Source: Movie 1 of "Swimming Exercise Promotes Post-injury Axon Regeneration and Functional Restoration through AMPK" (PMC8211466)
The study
The authors cut one posterior touch neuron (PLM) axon in Caenorhabditis elegans with a femtosecond laser, give some animals a session in liquid, and test touch response and axon regrowth afterwards. They ask whether physical exercise has any effect on these, and what part the energy sensor AAK-2/AMPK plays.

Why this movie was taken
It illustrates the exercise set-up. After a gentle touch test, each worm is placed alone in a well of a 96-well plate with 200 µl of M9 buffer and left for 90 min; the movie samples this session. The label reads "Swimming in M9, 96 well plate". No fluorescent marker is shown; the view is through a stereo microscope. The first frame shows a whole well and the last a closer view, so magnification differs within the file. Recorded at 15 frames/s, represented at 50 frames/s; no clock or scale bar is visible in the two frames seen. The caption does not give genotype or age; most such experiments used day-3 adults carrying Pmec-7::GFP.

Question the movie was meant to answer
How does a worm behave and move when placed in a liquid-filled well?

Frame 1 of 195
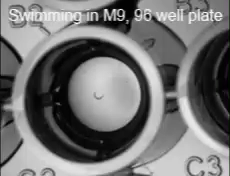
The system is a single *C. elegans* whose body-wall muscles, arranged in dorsal and ventral bands, bend it against an elastic cuticle and pressurised interior. In other work, cholinergic motor neurons contract muscle on one side while GABAergic neurons relax the opposite side, and stretch feedback helps pass each bend along the body. On agar this produces a slow, S-shaped crawl. In low-viscosity liquid, worms change to a swimming gait of nearly whole-body C-bends that alternate faster, at 1.5 Hz for adults in bulk buffer in one study (PMC2430527). Swimming also costs more energy than crawling (PMC5385602). Falling ATP relative to AMP activates AAK-2/AMPK, hence the study's interest in this energy sensor. The PLM neurons sense gentle touch near the tail and run axons forward along the body; they trigger escape rather than generate the swimming rhythm, so a worm with one cut PLM axon should probably still swim.

Here the worm is alone and free in M9, away from the well wall, and its whole body forms one deep C. That single bend fits a swimming stroke better than the multi-bend crawling posture. One frame cannot show whether the worm is beating or resting in a curved pose, nor which side is contracted.

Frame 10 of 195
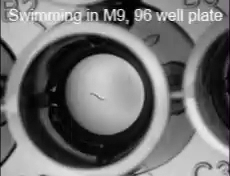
The worm is actively swimming, which rules out a held pose: its body wall muscles bend the whole body one way, then the other. From the opening C the body passes through a nearly straight, slightly S-shaped posture to a C of opposite sense by frame 4, then back through straight to the original C by frame 9. That is one full stroke in eight file frames. Roughly every third frame only repeats the one before, so the stroke spans about five distinct images. If those were taken at 15/s the stroke lasts about a third of a second, or 3 Hz; counting every file frame instead would give about 2 Hz. Adults in bulk buffer beat at 1.5 Hz in one study (PMC2430527), so the absolute rate stays uncertain.

Now the worm is starting the next reversal. Its weak S shows that one end has switched while the other still holds the old bend, so the contraction travels along the body. The end nearer the closer wall switches first; it is probably the head, as in forward swimming, though head and tail cannot be told apart here. The worm advances little over this cycle.

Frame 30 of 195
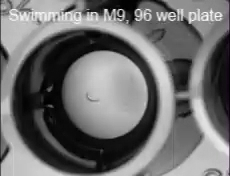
The worm keeps swimming without a visible pause, its dorsal and ventral muscles bending it alternately. The weak S deepens into an arch by frame 12, straightens by frame 13, and is followed by deep whole-body C-bends of opposite sense in turn, with the same sense returning at frames 16, 23 and 30. That is about seven frames per stroke, or near 3 Hz if the distinct images were taken at 15/s (about 2 Hz if every file frame is counted).

The bends stay deep over roughly three strokes, so nothing here suggests fatigue, though a second or so says nothing about 90 min. The regularity fits a motor rhythm sustained by motor neurons and stretch feedback, probably without fresh touch input.

Allowing for the slight zoom, the worm moves only about a quarter of a body length relative to the well, or a tenth per stroke. Much muscular work therefore yields little travel. At this scale viscous drag is at least comparable to inertia (PMC2430527), so the worm coasts little, and a bend that simply reversed in place would give almost no net push; thrust depends on the bend travelling along the body.

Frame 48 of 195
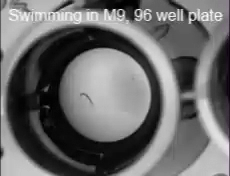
The worm is propagating each bend from one end to the other, which is what turns side-to-side beating into directed thrust. At frame 36 a new bend sits near the end facing the closer wall; by frame 39 a bend of the same sense lies near the opposite end, and frame 42 shows the body curved the other way. At frame 48 the early phase seen at frame 33 has returned, with one end hooked over and the rest still fairly straight. That is two strokes in 15 frames, about ten distinct images, so the rhythm holds.

Allowing for the zoom, the worm gains roughly a quarter of a body length toward the end where bends begin, as drag on a bend running the other way should make it. Travel alone does not tell head from tail, because a worm swimming backward would also move against its wave. Since sustained swimming is usually forward, the leading end is probably the head. Underneath, stretch feedback probably recruits motor neurons and muscle in sequence behind it. Bend depth shows no sustained decline.

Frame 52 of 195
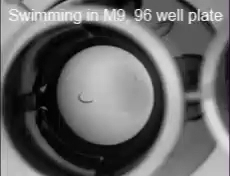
The worm completes about one half-stroke, handing contraction from one muscle side to the other. The bend hooked near the leading end at frame 48 deepens into a full arch by frame 49. By frame 51 the body is almost straight, with the leading end already curved the opposite way and a trace of the old bend at the far tip, and by frame 52 it forms a C of opposite sense, deepest toward the leading end. This strengthens the view that each bend starts at the leading end and runs backward. From arch to opposite C takes only two image steps, because frame 50 repeats frame 49, and that fits the rhythm of about five images per stroke.

Going from deep arch to nearly straight in a single step, less than a tenth of a second at 15 images/s, requires the shortened side to let go quickly. Elastic recoil of the cuticle probably helps, alongside GABAergic inhibition; in other work, worms lacking GABA transmission swim at lower frequency (PMC7986531). The worm hardly moves relative to the well, as expected for half a stroke.

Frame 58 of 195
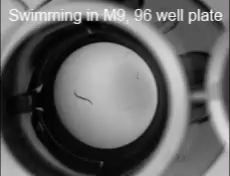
The worm completes a full stroke cycle and begins the next reversal, its muscles still running the same wave pattern. The C at frame 52, deepest near the probable head, moves rearward by frame 54 as the front straightens. The front then hooks the opposite way at frame 55, and that bend becomes a whole-body arch by frame 57. Now the body is a stretched S: the leading end has switched sides while the rear keeps the old bend. Frames 51 and 58 match in phase, giving seven file frames, or five distinct images, per stroke: about 3 Hz if those images were taken at 15/s.

The S means muscles on opposite sides are probably shortened at once in front and rear. In other work, the swimming wave is longer than the body (PMC4277086), so C shapes dominate and S shapes appear briefly as bends hand over. B-type motor neurons, which are required for forward movement (PMC5780042), probably drive this sequence if the leading end is the head. The worm neither reverses its wave nor pauses, and it gains little ground.

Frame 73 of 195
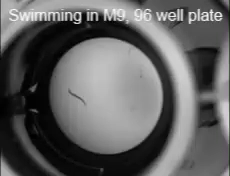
The worm keeps swimming, its muscles completing two more full strokes with the bend order unchanged. A C whose bend has moved toward the rear (frame 61) gives way to a new hook of opposite sense at the probable head (frame 63). This hook deepens into an arch by frame 64. By frame 67 the body has swung to the opposite C, and by frames 70 to 72 the front hooks over again. The stretched S at frame 73 matches frame 58, so two strokes take 15 frames, about five distinct images each, and the rhythm is close to that of the first strokes.

Allowing for the zoom, the worm gains about a fifth of a body length toward its leading end, or roughly a tenth per stroke. That steady direction suggests the forward circuit stays engaged; in other work, AVB command interneurons are essential for normal forward locomotion and are joined to B-type motor neurons by gap junctions (PMC5780042). Neither a reversal nor a pause appears, and bends remain deep, so muscle and its energy supply are probably not yet limiting.

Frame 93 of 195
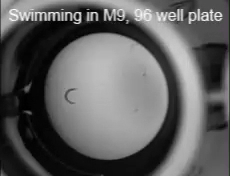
The worm begins to curve away from the nearer wall while it keeps swimming, its muscles completing about two and a half more strokes without a pause or a reversed wave. The stretched S of frame 73 becomes a deep C by frame 76, and the opposite muscle side holds a shallower arch at frame 79. A new hook forms at the probable head by frame 82, and by frame 85 the bend lies near the rear, again showing front-to-back spread. The deep C at frame 93 resembles frame 76, giving 17 frames for two strokes, slightly slower than before but within phase-matching error.

The C-bends that open away from the wall are now clearly deeper than those that open toward it, and over these frames the body axis swings by about a third of a right angle to the deeper side. The muscle on that side is therefore probably contracting more strongly or for longer. The worm also gains about a fifth of a body length. In other work, each contraction needs calcium entry through channels such as EGL-19, and SERCA pumping helps muscle relax. Myosin and pump together probably make this rhythm costly in ATP, although AMPK activity cannot be seen here.

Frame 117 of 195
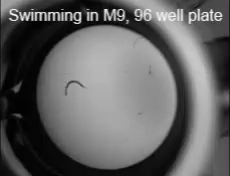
The worm keeps up its swimming rhythm and turns most sharply here, its bends unequal on the two sides. C-bends of one sense return at frames 93, 100, 109 and 117, with shallower opposite bends at 103 and 112. That fits about three strokes in 24 frames, so the pace holds or slows slightly.

The body axis rotates by about three quarters of a right angle, always toward the side that bends deeper. Allowing for the zoom, the worm gains about 0.4 of a body length, veering from the nearer wall without touching it. At frame 97 a new hook sits at the end that leads this travel. The same end starts the wave before and after the turn, so this is a curved path and not a switch of swimming direction.

The side-to-side bias probably reflects stronger or longer contraction on one muscle side; in other work, SMDD head motor neurons steer forward movement by balancing dorsal against ventral head bending (PMC6010301). The bias is seen along most of the body, so body motor neurons may share it. Fluid flow or tilting of the body could also contribute. Bends remain deep, so muscle output is not visibly falling.

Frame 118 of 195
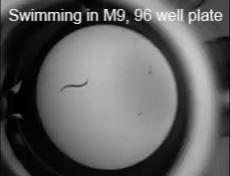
The worm releases a whole-body bend and starts the next half-stroke. In one frame, the arch at frame 117 relaxes into a shallow S. The end pointing toward the well's centre has already hooked to the opposite side, while the wall-side end keeps the old curve. The middle swings one way as both tips swing the other, so the worm gains almost no ground.

The release takes one image step, less than a tenth of a second at 15 images/s, as fast as the release between frames 49 and 51, where one frame was a repeat. Muscle relaxation and cuticle recoil probably combine with contraction on the new side to make it this quick.

The new bend begins at the centre-facing end, the same end that has led the wave and the travel through the turn, so the worm is probably still swimming forward. That tip looks fine and pale, which could mean a transparent nose, a tail, or motion blur, so its identity stays open.

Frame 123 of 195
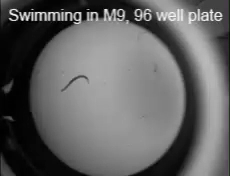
The worm passes a bend from the end facing the well's centre to the opposite end, continuing the same wave direction as before. The hook at frame 118 deepens into a C with its sharpest curve near that centre-facing end by frame 120. At frame 121 the same bend sits near the wall-side end while the front hooks the other way, and by frame 123 the front hook is an arch over a nearly straight rear. The centre-facing end is therefore still where bends start, and is probably the head.

Frames 118 and 121 are nearly mirror phases, so a half-stroke took two to three image steps, in keeping with about five images per stroke.

The bend is clearly deeper at the front than at the rear, probably reflecting stronger drive or muscle output near the leading end, although a thinner, less loaded end would also bend more easily. Other work puts the peak bending of swimmers nearer the midbody (PMC12869499), so this front weighting may be particular to this worm. Allowing for the zoom, the worm gains perhaps a tenth of a body length along its leading direction.

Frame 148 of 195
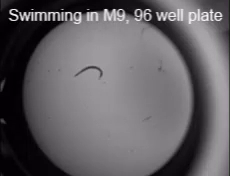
The worm sustains its swimming gait with no visible pause or reversed wave. Opposite muscle sides win control of the front in turn: the arch at frame 123 is mirrored at frame 127, and the mirror pair repeats at frames 139, 144 and 148. That fits about three strokes in 25 frames, or between five and six distinct images each, a little slower than the first strokes.

Bends still run rearward. After the bend at frame 127, the body at frame 130 keeps that sense only at the wall-side end while the front has switched; frame 135 shows the mirror-image S. The worm gains a little over half a body length toward its centre-facing end, allowing for zoom, so each stroke now yields about 0.18 of a body length, more than the tenth or so of the early strokes. Its heading still swings, but more slowly, and the two sides bend more equally, so less of each stroke probably goes into turning.

The front hook at frame 148 is as deep as any here, so no fatigue shows. In other work, rhythm-generating circuits exist in both head and midbody and entrain one another (PMC5780042); such coupling probably keeps this wave ordered.

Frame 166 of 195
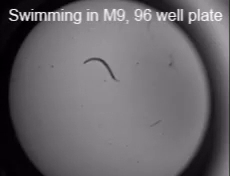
The worm keeps up its swimming gait, completing about two more strokes without a pause. The deep arch of frame 148 returns at frame 157, and by frame 166 the body nears the S of frame 151, with one bend still at the wall-side end while the centre-facing end switches sides. That gives a little over eight frames per stroke, slower than the seven or so at the start. Allowing for the zoom, the worm gains about a third of a body length toward its centre-facing end, roughly 0.18 per stroke, as over the previous strokes. Steady rhythm and travel show no sign of failing muscle output.

The fine, pale tip at that leading end recurs at frame 166, so motion blur is unlikely to explain it every time. It could be the transparent head in front of the dark gut, or a tail if the worm is swimming backward. In other work, A-type motor neurons drive backward waves (PMC5780042), but sustained backward swimming is less common, so forward swimming by B-type neurons remains more likely, though unproven.

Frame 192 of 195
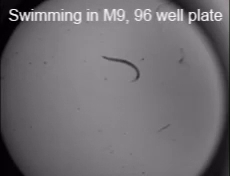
The worm still drives itself toward its leading end, but its stroke rhythm is now slower. Opposite muscle sides alternate at frames 169, 174 and 178, and the deep front hook of frame 183 returns at frame 192. Both matching pairs give nine frames, or six distinct images, per stroke, against about seven frames and five images early on. The drop has been gradual, and the repeated frames recur at a fixed interval, so they do not cause it; a change in camera interval could still mimic it.

Bends stay deep and, allowing for the zoom, each stroke still gains about 0.15 of a body length, so muscle force is not visibly failing. A change in motor-circuit drive is therefore a likelier cause than energy depletion, which should be slight after only some 9 to 13 s of the recording, depending on its true frame rate. How long the worm had already swum is unknown.

At frame 192 the leading end curls tightly while the rear stays nearly straight. This fits a strongly driven head, though the fine, pale tip leaves a tail possible.

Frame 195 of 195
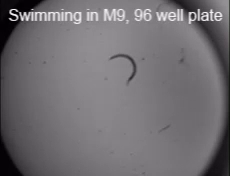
The worm passes one more bend rearward as the movie ends, still swimming. The tight hook at the leading end deepens by frame 193 while the straight rear begins to curl. By frame 195 the curve has spread into an even C along the midbody and rear, and the leading tip has straightened. Muscle there has probably relaxed ahead of contraction on the other side, while motor neurons farther back still hold the bend, but the reversal itself is not seen. The same end still starts the wave; forward swimming remains the likelier reading, without proof that this end is the head.

Overall, the worm swims continuously for about 24 strokes with deep bends and no visible pause. Its mean rate is about 2.8 Hz if the distinct images were taken at 15/s, or 1.9 Hz if every file frame counts. Three frames cannot test the mild slowing. These 9 to 13 s show vigorous muscle work, but not whether it lasts 90 min, activates AMPK or affects axon regrowth.

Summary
A swimming *C. elegans* bends its body by shortening dorsal and ventral muscle in alternation against an elastic cuticle. From other work, cholinergic motor neurons excite one side, GABAergic neurons relax the other, and stretch feedback helps pass each bend along. About one file frame in three repeats the one before, leaving some 130 distinct images. The movie lasts about 9 s if those were taken at 15/s, or 13 s if every file frame counts.

From the start the worm beats in deep C-bends, with brief S shapes as sides hand over, and completes about 24 strokes without a visible pause. Every bend runs from the same leading end to the trailing end, so drag pushes the worm the other way. The wave is about two body lengths long, and bending is roughly three times deeper near the leading quarter than near the trailing end. The worm travels about one body length toward the nearer wall by frame 93, at about a tenth of a body length per stroke. It then curves away without touching the wall and covers nearly two more body lengths past the well's centre, at 0.15 to 0.18 per stroke. Strokes lengthen from about five to six images, a slowing of some 17%, while bends stay deep. AMPK, ATP and axons are not visible.

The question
The movie partly answers it. It clearly shows the immediate behaviour of one worm: continuous, rhythmic swimming rather than crawling or resting. Opposite C-bends alternate across frames 1–30, and frames 48–58 show one stroke passing along the body. Frames 73–117 show the turn from the wall, and frames 123–195 the continued travel. The absolute rate is uncertain: about 3.0 falling to 2.5 Hz from the distinct images at 15/s, or about 2.0 to 1.7 Hz from file frames. The clock in the paper's second movie, where every other frame is a repeat, runs at about 17 distinct images/s; its untreated worm also takes five images per stroke, which favours the faster reading. Adults in bulk buffer beat at 1.5 Hz in one study (PMC2430527), so the stated frame rate may need checking.

The movie cannot show whether swimming lasts 90 min, because it samples seconds at an unknown point. With one worm of unstated genotype and age, and no comparison on agar or after axotomy, it shows neither typical behaviour nor any benefit of exercise.

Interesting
1. The worm turns back before reaching the wall. The same end starts the wave before and after, so it follows a curved path and does not switch swimming direction. Its axis rotates by about 100 degrees over frames 73–117, toward the side that bends deeper, which suggests biased drive to one muscle side; flow or body tilt could add to it. Confidence is high for the turn, moderate for the bend bias and low for its neural cause. The leading tip is pale, like the leading end of the untreated worm in the second movie, which favours a head, but this worm is too small in the image to prove it. Tracking head-marked worms at higher magnification, in wells of different width, would test it.

2. The stroke slows gradually by about 17% while bend depth holds and travel per stroke rises from about 0.10 to 0.15–0.18 of a body length. That argues against weakening muscle and suggests changed circuit drive, with less of each stroke lost to turning or to drag near the wall. Confidence is moderate for the slowing, since the camera interval is not known, and low for the cause. Timestamped 90-min recordings of wild-type and *aak-2* worms would test it.

3. Bends are deepest toward the leading end throughout, perhaps through stronger anterior drive, whereas other work puts peak swimming curvature at the midbody (PMC12869499). Confidence is moderate to high for the pattern and low for the cause. Curvature maps with muscle calcium imaging could separate drive from body mechanics.

